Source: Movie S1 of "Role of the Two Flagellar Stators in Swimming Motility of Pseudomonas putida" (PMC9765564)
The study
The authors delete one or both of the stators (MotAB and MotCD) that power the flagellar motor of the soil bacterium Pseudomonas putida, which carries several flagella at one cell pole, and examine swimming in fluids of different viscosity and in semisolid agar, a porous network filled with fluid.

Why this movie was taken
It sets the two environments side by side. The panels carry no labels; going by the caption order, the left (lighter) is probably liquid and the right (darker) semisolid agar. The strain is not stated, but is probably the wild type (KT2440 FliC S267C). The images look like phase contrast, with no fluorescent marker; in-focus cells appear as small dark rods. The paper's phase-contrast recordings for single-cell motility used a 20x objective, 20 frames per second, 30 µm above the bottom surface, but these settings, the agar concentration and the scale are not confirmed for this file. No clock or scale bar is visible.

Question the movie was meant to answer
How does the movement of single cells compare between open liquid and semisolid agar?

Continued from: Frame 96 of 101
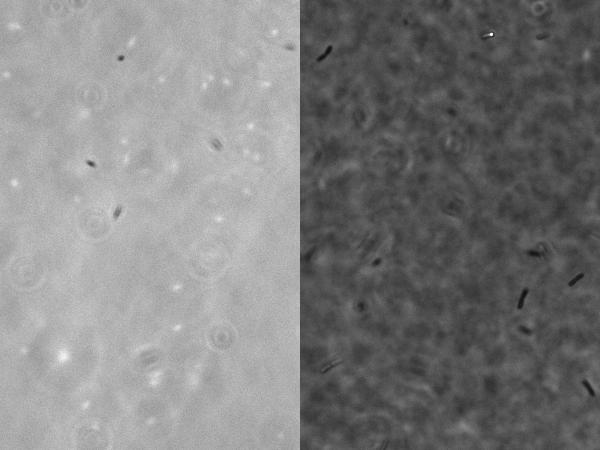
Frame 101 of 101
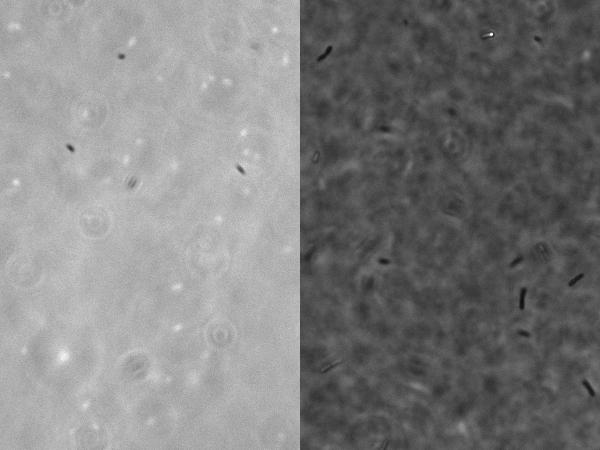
The gel swimmer completes one long leg in the presumed agar and stops again. The rod that had come back to the ringed cell keeps going in the same direction, about one and a half body lengths over three frames, then stops and tilts further. Together with its earlier legs, this makes it run in, back up and run in again without an end-for-end turn, so motor reversals probably move it to and fro through the same region without carrying it away. The small cell retracing its path also arrives, within about a body length of where it was first trapped, and turns lengthwise there: a round trip. A blurred cell higher up sharpens and advances about two lengths. One of the four sharp rods swings roughly 15 degrees in place, so it is not rigidly held along its length.

In the presumed liquid, three rods cover about two to three body lengths each on different headings, none reversing.

Overall, both environments contain motile cells with interrupted runs. In liquid, cells usually resume travel within a few frames, often at a new speed; in gel, thrust more often ends in pivoting, depth changes, arrest or a retraced path. Which stator matters cannot be judged here.

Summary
*Pseudomonas putida* swims by turning a polar tuft of flagella. In the presumed liquid, cells run mostly smoothly, some along curved paths, at differing speeds. Four cells together reverse seven times: two at frames 28-31, one at 44, two at 56-58 and two near 83. Motor switching is the likely cause, and each time the cell's speed changes by roughly one and a half to three and a half times. The non-swimming cells drift by up to about one body length over the movie, so there is a weak flow or stage drift, too slow and uniform to explain the runs.

In the presumed agar, thrust gives travel only where polymer leaves room. One cell stalls by frame 15, is freed by 20 and leaves by 24. Others pivot in place (24-38) or tip rapidly (77-79). One rod runs in (53-65), backs up (66-73), waits, and runs in again (92-99). A small cell leaves a trap at 38, moves out in steps until 70, then returns along the same path (76-100). Four sharp rods keep their places throughout, one rocking by 10-15 degrees.

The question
The movie answers partly. In liquid, swimmers often cover more than ten body lengths without a stop, and a reversal costs only a few frames, although it can slow the cell. In agar, a clear uninterrupted run reaches only about five body lengths (53-65) and is followed by arrest, pivoting, a change of depth or a reversal; single cells stay put for nearly 20 to about 30 frames (9-37, 54-84, 73-91). Displacement per frame within gel runs overlaps that in liquid, so the gel mainly shortens runs and adds waiting. Other work on *P. putida* in agar likewise finds brief runs between longer immobile phases (PMC12205082). Motor reversal is likely in both environments but not proven, because flagella are unseen. The panels' identities, scale and frame rate are unconfirmed, and many cells leave focus, so absolute speeds and trapping times cannot be given. The movie does not test stator function.

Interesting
1. Swimmers in liquid change speed whenever they reverse. One rod goes slow, fast, slow, fast over three reversals (28-30, 56-58, 83) and stays near focus, so swimming in depth is unlikely to explain it. Elsewhere, wrapped cells swim more slowly than pushers or pullers (PMC5711944), so the slow legs may be wrapped ones. Confidence is moderate. Image labelled flagella across reversals in the wild type and in each stator mutant.

2. A gel cell retraces its outward path to within a fraction of a body length (76-98), and a rod runs in, backs up and runs in again (53-99), neither showing an end-for-end turn. Motor reversal may free cells yet leave them shuttling in one channel. Confidence is moderate. The FliC S267C substitution allows dye labelling of filaments; compare the stator mutants and a smooth-swimming chemotaxis mutant in the same gel.

3. The gel's four stationary rods look about one and a half to two times as long as its mobile cells, and one is slightly bent or constricted. Length might promote trapping, or trapped cells may simply grow: the study's division movie shows a trapped wild-type rod constricting. Surface attachment or loss of motility could also hold them. Confidence is low. Track many cells by length, including filamentous and non-flagellated ones.

